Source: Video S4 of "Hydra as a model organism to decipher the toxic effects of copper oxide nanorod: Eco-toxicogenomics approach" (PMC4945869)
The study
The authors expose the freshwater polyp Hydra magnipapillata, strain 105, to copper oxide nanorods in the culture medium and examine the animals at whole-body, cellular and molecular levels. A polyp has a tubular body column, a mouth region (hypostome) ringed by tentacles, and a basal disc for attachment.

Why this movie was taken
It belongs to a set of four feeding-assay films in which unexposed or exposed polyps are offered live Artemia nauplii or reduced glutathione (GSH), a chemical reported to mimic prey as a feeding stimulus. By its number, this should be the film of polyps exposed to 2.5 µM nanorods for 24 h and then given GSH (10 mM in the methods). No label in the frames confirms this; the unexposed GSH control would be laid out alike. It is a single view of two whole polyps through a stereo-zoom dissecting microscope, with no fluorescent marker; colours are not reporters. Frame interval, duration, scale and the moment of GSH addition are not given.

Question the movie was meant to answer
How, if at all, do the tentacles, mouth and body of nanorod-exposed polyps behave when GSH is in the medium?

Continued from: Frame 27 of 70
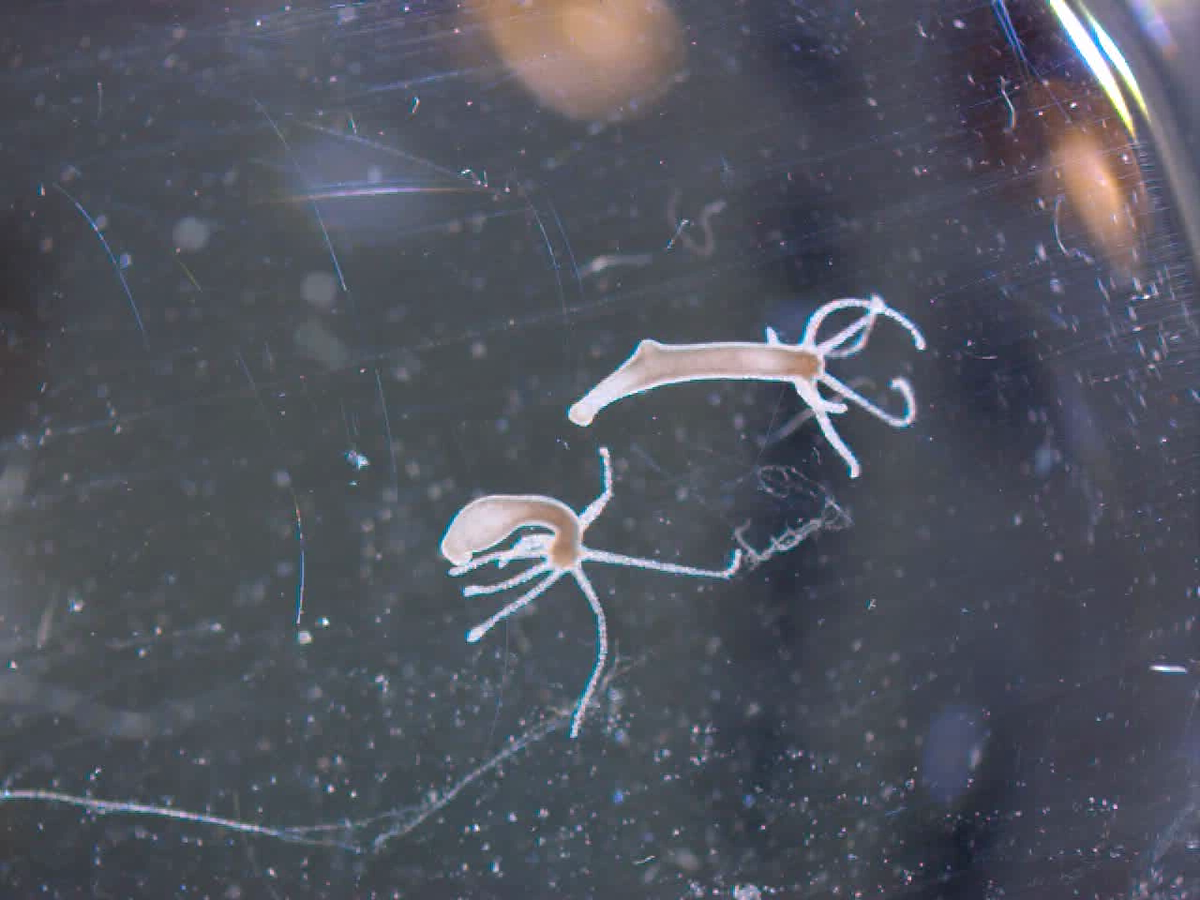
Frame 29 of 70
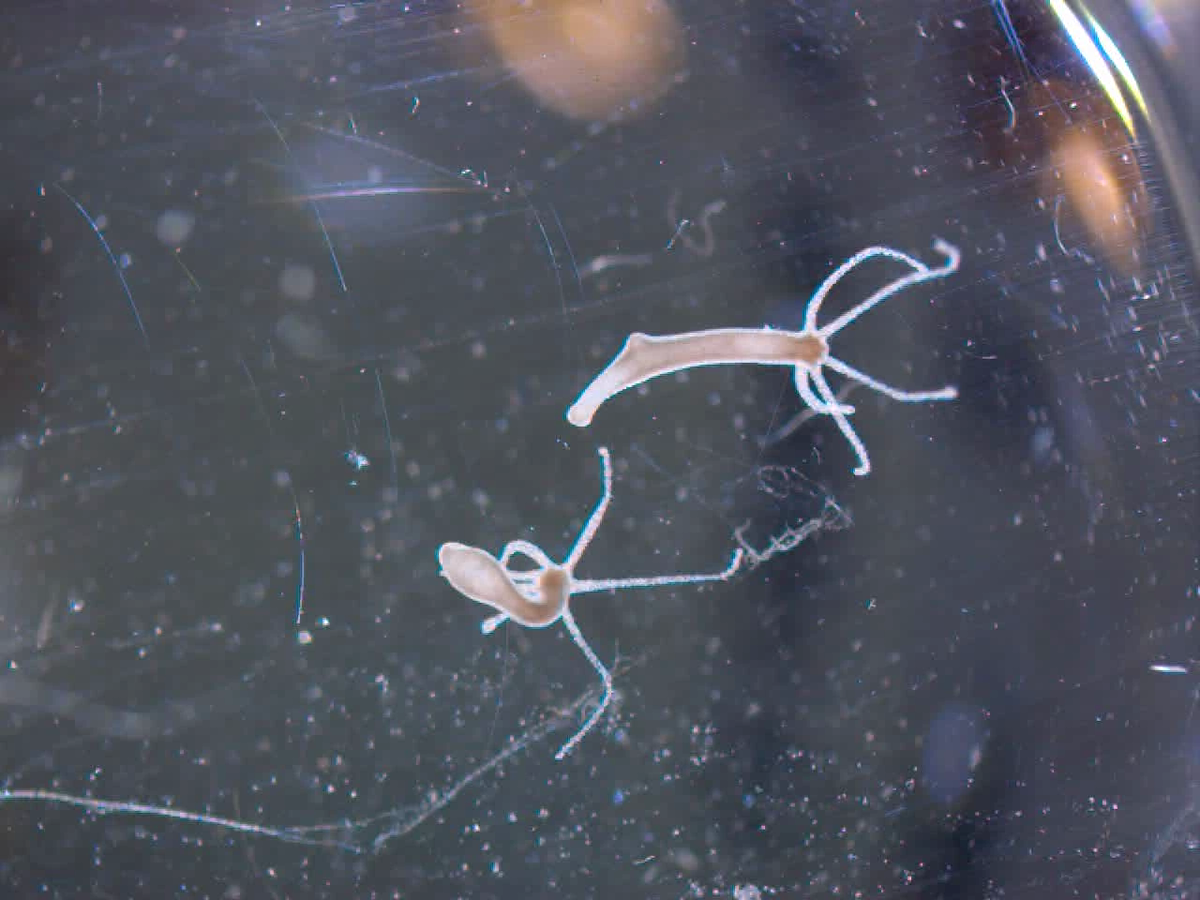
The less extended polyp abruptly reverses its column bend. The arch holds at first, then within one frame step the trunk crosses to the other side of the crown, while the pale aboral end stays almost in place. This supports bending between two restrained ends: the stronger lengthwise contraction probably switched to the opposite flank, perhaps with a passive snap of the bowed, fluid-filled tube. The crown shifts only slightly. Two tentacles keep their tips in place, one at the debris and one near the other polyp's foot, and the latter straightens and lengthens, so tip adhesion probably helps hold the crown. The trunk now partly covers other tentacles, and the loop on its new concave side need not be a feeding curl.

In the anchored polyp, the column is nearly steady while the crown reopens: a hooked tentacle straightens and a folded one extends outward, though a short one stays curled. Earlier writhing has therefore not progressed to sustained folding over the mouth, which favours searching or a weak, brief GSH response.

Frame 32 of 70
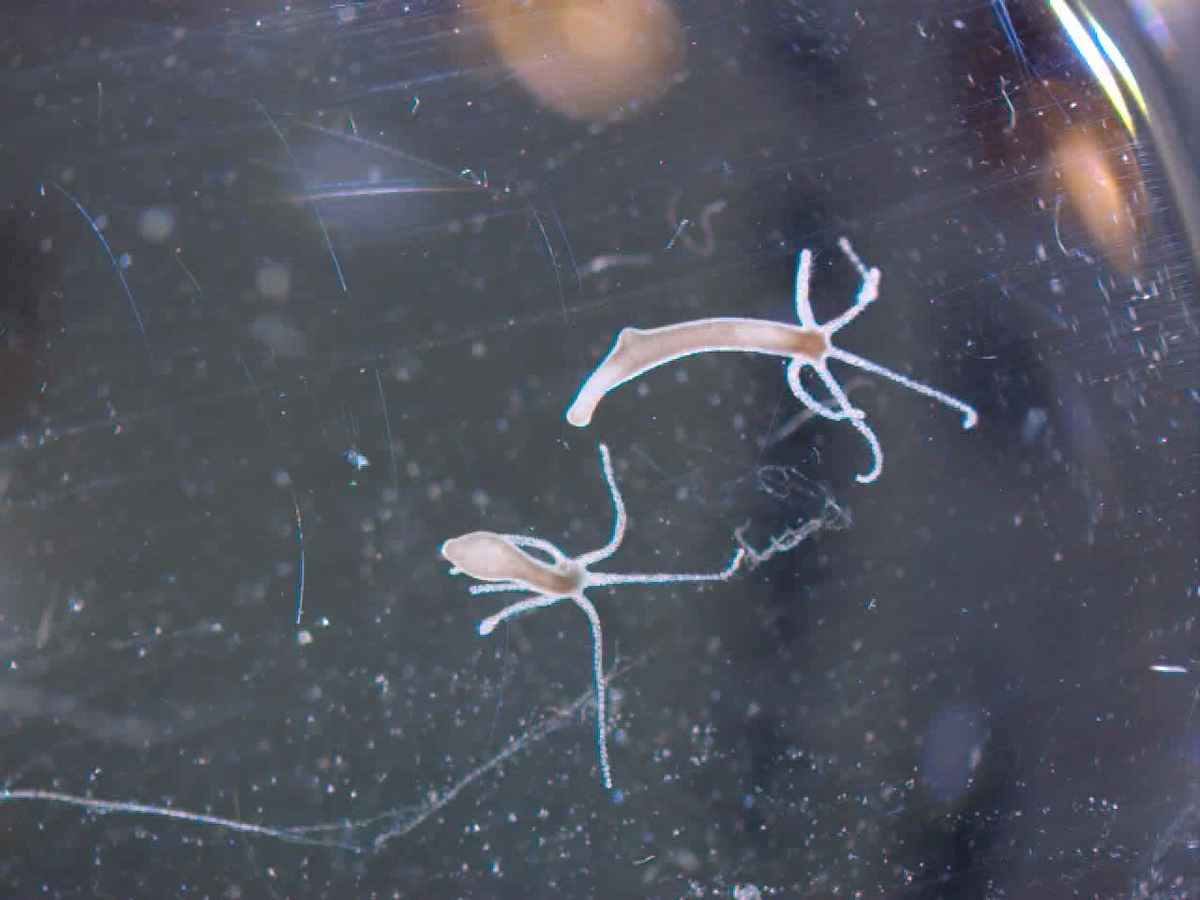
The anchored polyp contracts two neighbouring tentacles almost together. Both first reach outward, one straightening and then kinking into a zigzag while the other arches across it; within the last frame step both shorten to stubs, the straighter one visibly thickened. Near-simultaneous shortening suggests a shared nerve signal, or one tentacle triggering the other on contact. Meanwhile a tentacle on the opposite side lengthens, the small curled one stays curled, and the column only arches slightly, so this is not a whole-crown contraction. The stubs point outward rather than over the mouth, which fits a local withdrawal better than a GSH feeding posture.

The other polyp unbends, mostly in one step. Its trunk straightens as the crown shifts away from the nearly fixed aboral end, uncovering tentacles beside the column. The tentacle near its neighbour's foot bows while its tip stays put, and the debris-held one shortens slightly, which strengthens the case for tip adhesion. A third loses its kink and lengthens. Neither animal shows sustained inward curling.

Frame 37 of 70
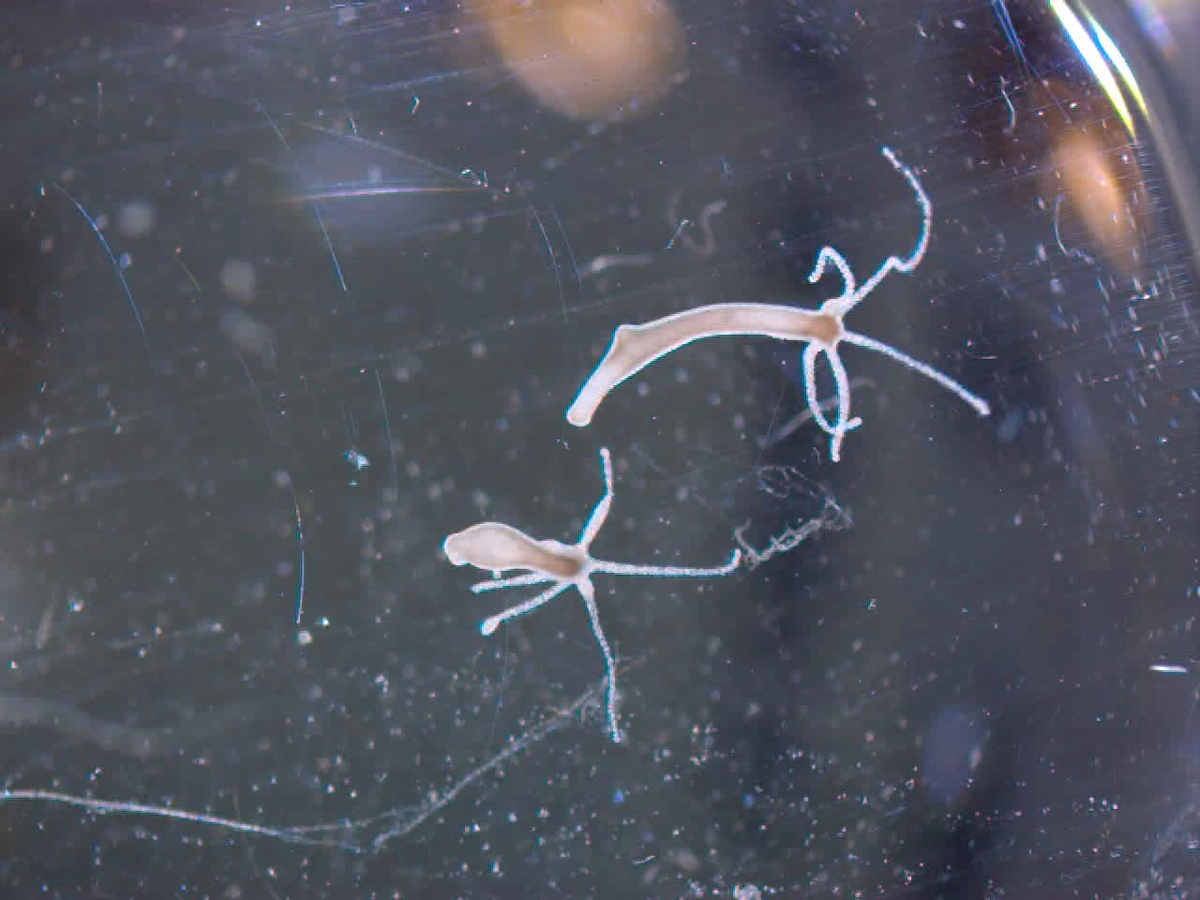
The anchored polyp relaxes one of its two contracted tentacles quickly. The kinked one reaches out into a long arc, then bends again near its middle. Its thickened neighbour instead forms a hook whose tip turns back toward the column rather than over the mouth. Their shortening together was therefore brief, and each soon came under separate local control. On the opposite side, one tentacle abruptly shortens and thickens, then partly re-extends, while a long one swings toward it, hooks at its tip and straightens again. The column lengthens only slightly. This asynchronous shorten-and-recover activity shows that contraction is reversible, but it resembles searching as much as a weak GSH response.

The other polyp arches its oral half in one step, then straightens about two steps later, with its aboral end nearly fixed. One-sided lengthwise contraction followed by relaxation is likely. Two outstretched tentacles shorten moderately and thicken near their bases, probably by contracting locally. The debris-held one keeps its tip in place. Still, neither crown folds inward.

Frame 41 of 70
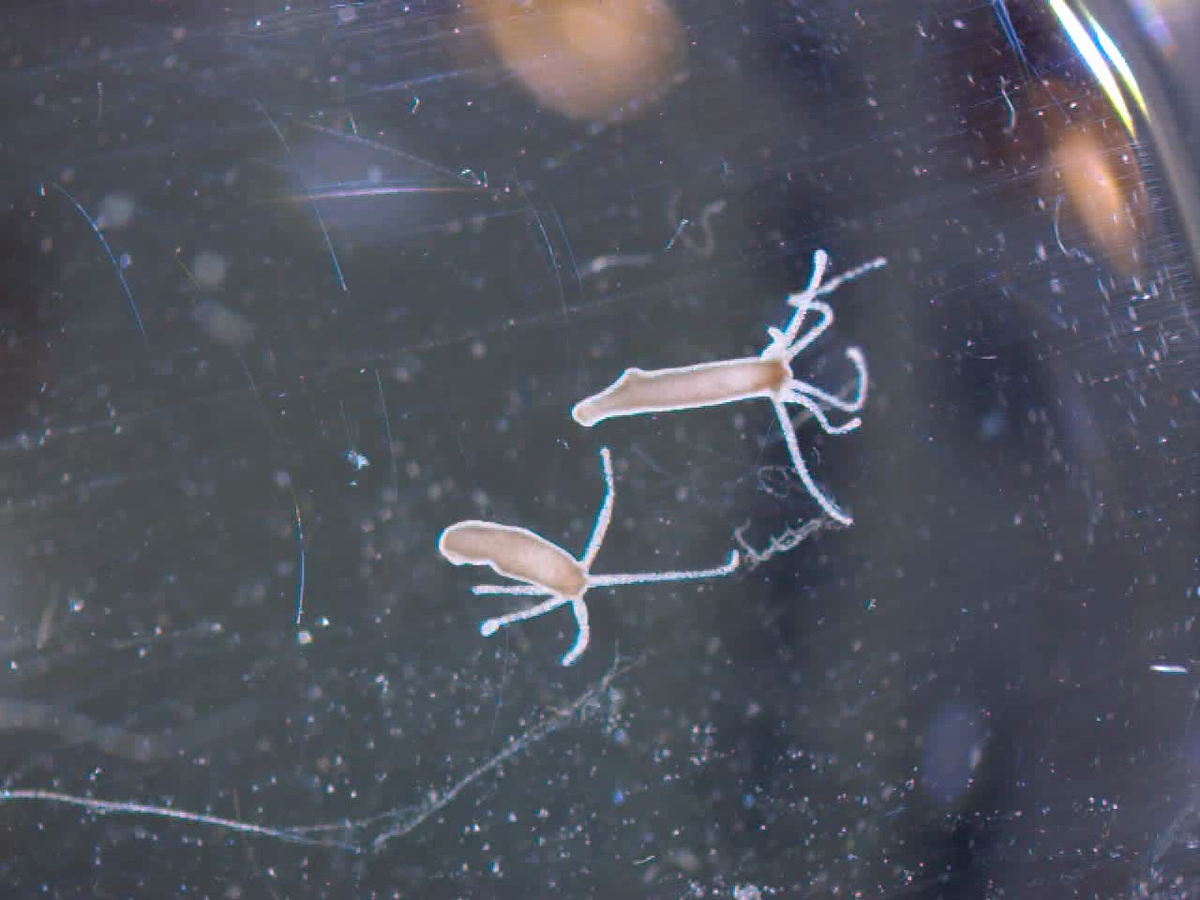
The anchored polyp holds its column nearly steady, then shortens it by roughly a third within the last frame step. The crown draws toward the fixed foot as the arched trunk straightens and widens slightly, so lengthwise ectodermal fibres probably contracted all around the tube. Such whole-column contractions occur spontaneously in Hydra. Beforehand, one tentacle kinks into a zigzag while another bends, coils at its tip and then reopens into a hook. A third lengthens until its tip reaches the debris. After the contraction most tentacles bunch ahead of the crown, perhaps partly trailing through water drag. This is not clear folding over the mouth, so a GSH response remains possible but unproven.

The other polyp bends its oral half beside a looped tentacle, then straightens in one step. The oral half widens and the dark–pale contrast evens out, probably because its circular fibres relaxed and gut contents redistributed. In that same step, one long tentacle loses about half its length while the debris-held one barely changes, showing selective local contraction.

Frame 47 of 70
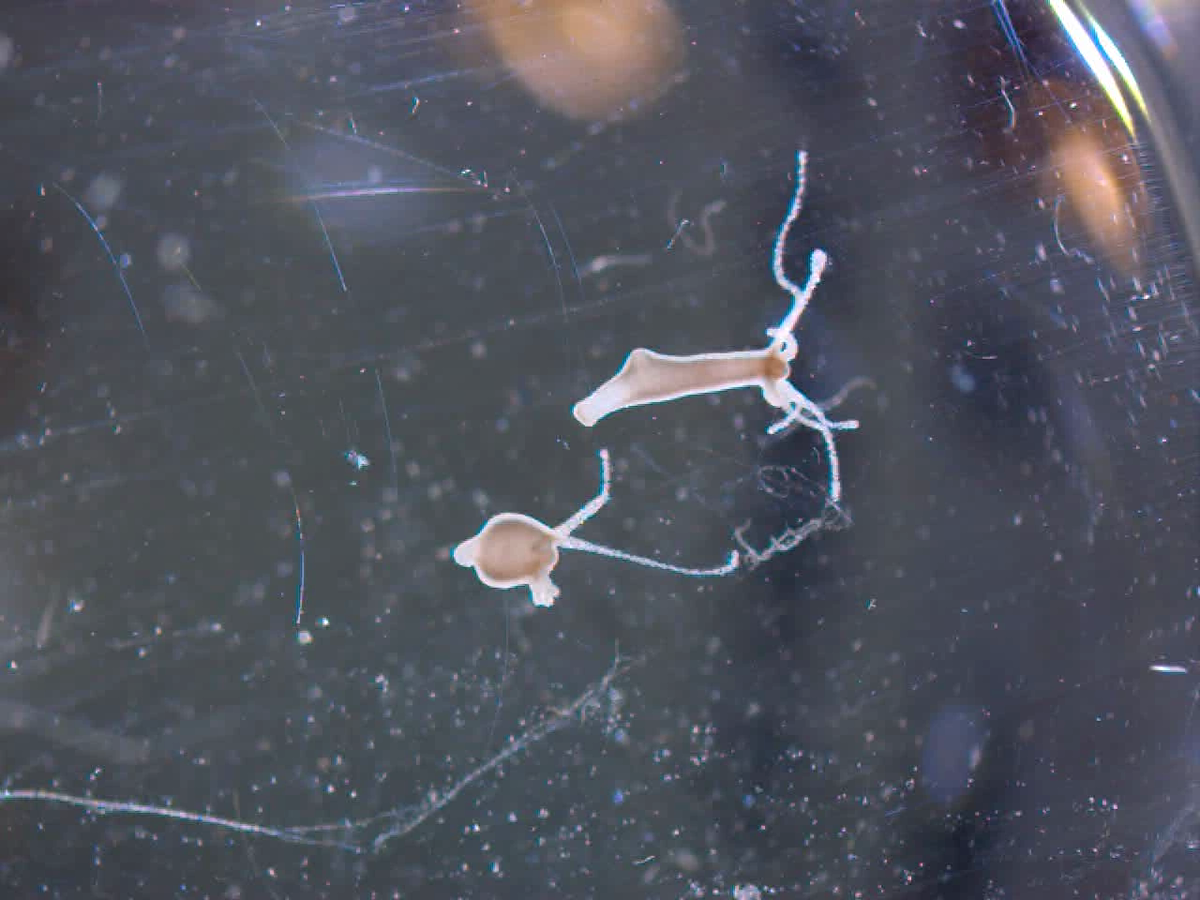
The less extended polyp contracts almost into a ball, its strongest contraction so far. Over the first three frame steps its column shortens and widens into a near-sphere with a pale aboral knob, then holds. Lengthwise ectodermal fibres have probably contracted all around the tube while gut fluid bulges the wall. One free tentacle shortens early; two others collapse into a cluster of stubs only later. The two tip-held tentacles stay stretched, further supporting tip adhesion. A contraction burst, irritation or copper toxicity could each explain this, but it is not a feeding posture. A dark patch near the crown might be the hypostome tilting into view; mouth opening is not resolved.

The anchored polyp keeps its column length but narrows and darkens orally as its aboral part pales and widens, suggesting circular contraction pushes fluid toward the foot. One tentacle curls, shortens and re-extends; the debris-side one withdraws, and several bunch briefly beside the mouth before one reaches the debris again. This is the nearest approach to inward curling yet, but it is transient and partial.

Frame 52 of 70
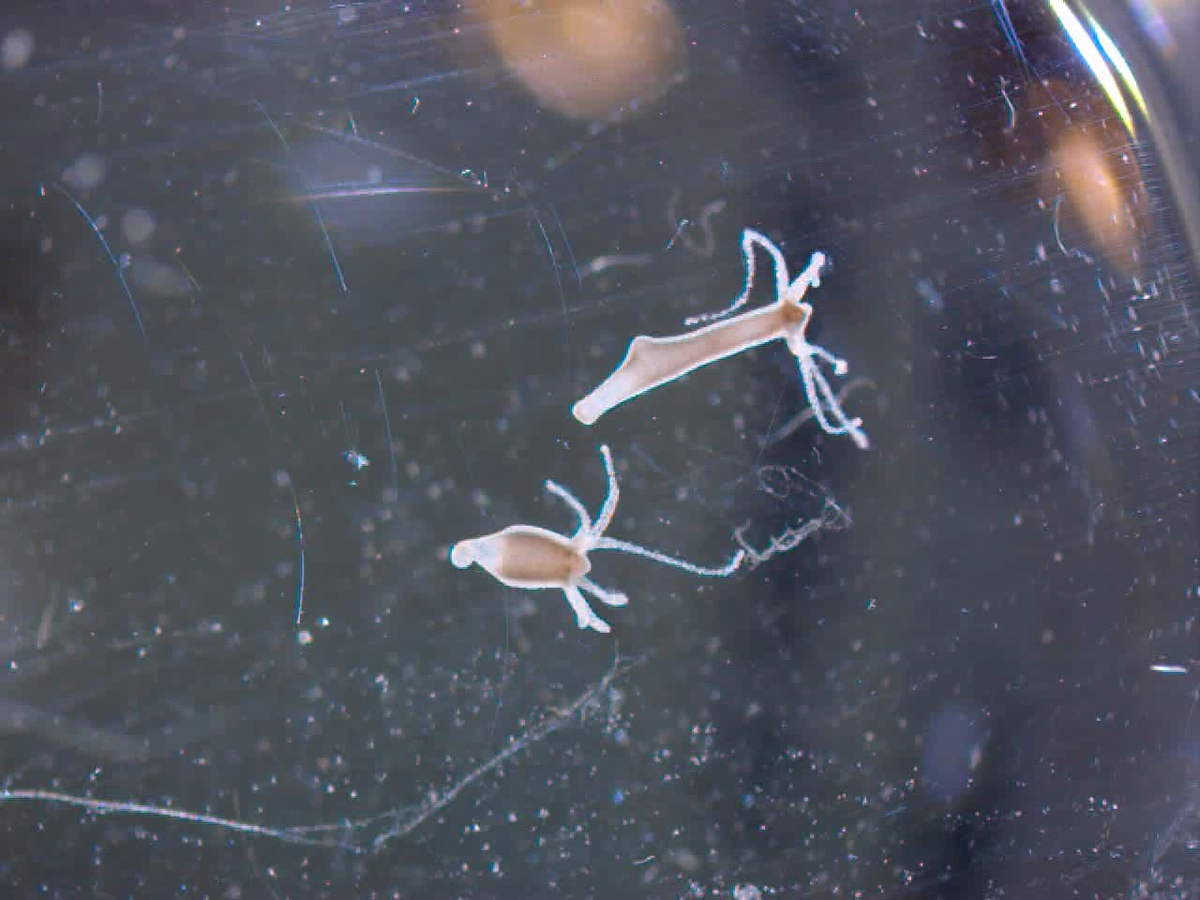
The balled polyp is recovering, so its strong contraction was reversible. Its column lengthens gradually from a near-sphere into a spindle with a narrow stalk above the foot, and the stubby tentacles re-extend and separate, including one newly visible beside the column. The lengthwise ectodermal fibres are probably relaxing while circular fibres squeeze gut fluid along the tube. The aboral end stays put as the crown moves toward the debris-held tip and that tentacle shortens. Recovery fits an ordinary contraction burst better than lasting toxic collapse, though milder copper effects remain possible.

The anchored polyp withdraws its debris-side tentacle, while the long one opposite folds back along the column, away from the mouth. Another tentacle first reaches outward, then swings across the crown; a pale bend then covers the dark oral tip, but one step later the crown has reopened. This is the closest approach to inward folding so far, yet it is brief and involves few tentacles. In that last step the column pivots about its foot and lengthens modestly. GSH-driven feeding remains unproven.

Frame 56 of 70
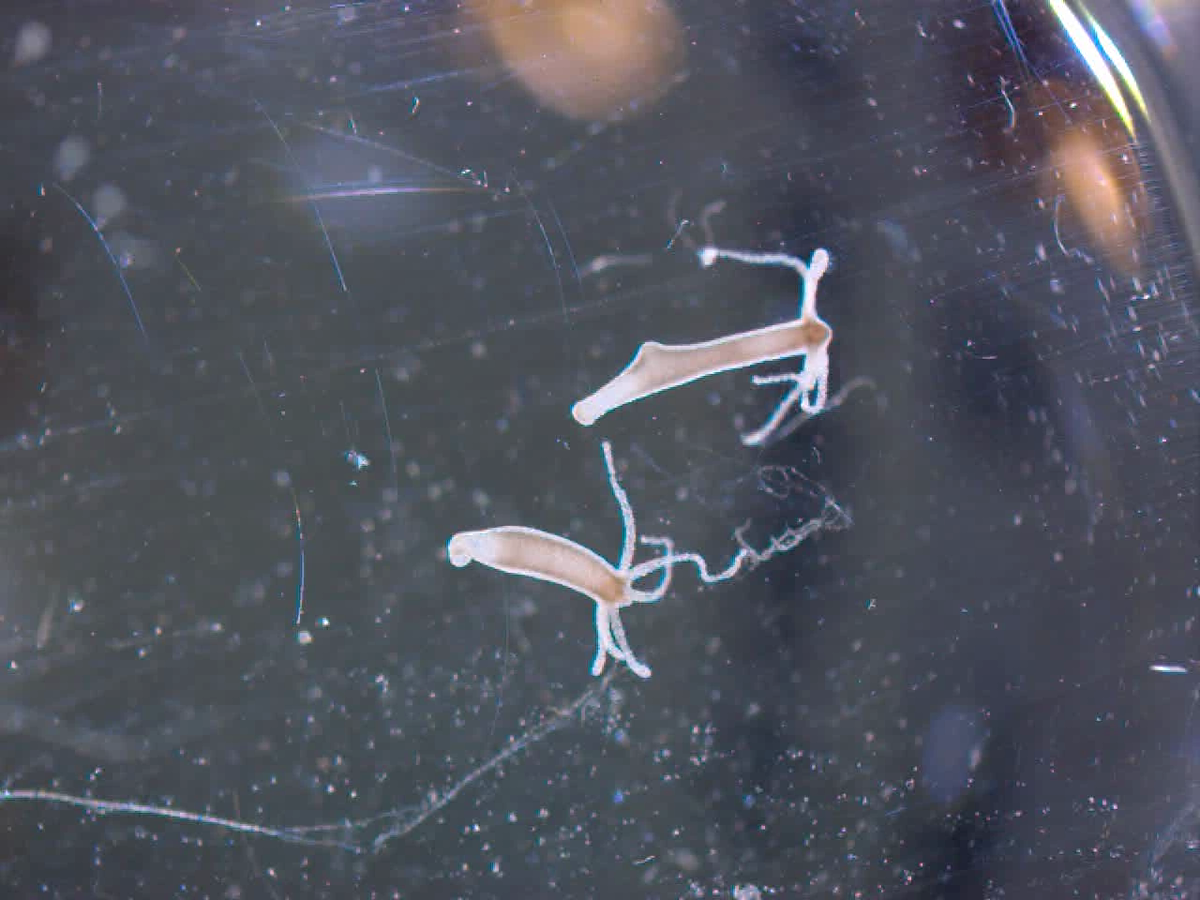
The recovering polyp keeps extending, its column lengthening by about a third and narrowing while the aboral end stays put. The lengthwise fibres are probably still relaxing as circular fibres squeeze the gut fluid. The debris-held tentacle goes slack and kinks as the crown advances, so the extending column, not a pull from that tentacle, probably drives the movement. The tentacle near the neighbour's foot stretches with its tip fixed, which again fits adhesion. A short free tentacle lengthens, swings across the others and hooks beside the crown, but it does not settle over the mouth.

The anchored polyp's column lengthens only slightly, while its tentacles turn back toward the foot. The long one reaches outward, shortens into bends, touches or overlaps the trunk, then swings out again; those opposite bunch and sweep aborally. This leaves the domed hypostome uncovered, the reverse of a feeding posture. Nerve and muscle evidently still work, but these frames cannot tell failed GSH sensing from weak stimulation.

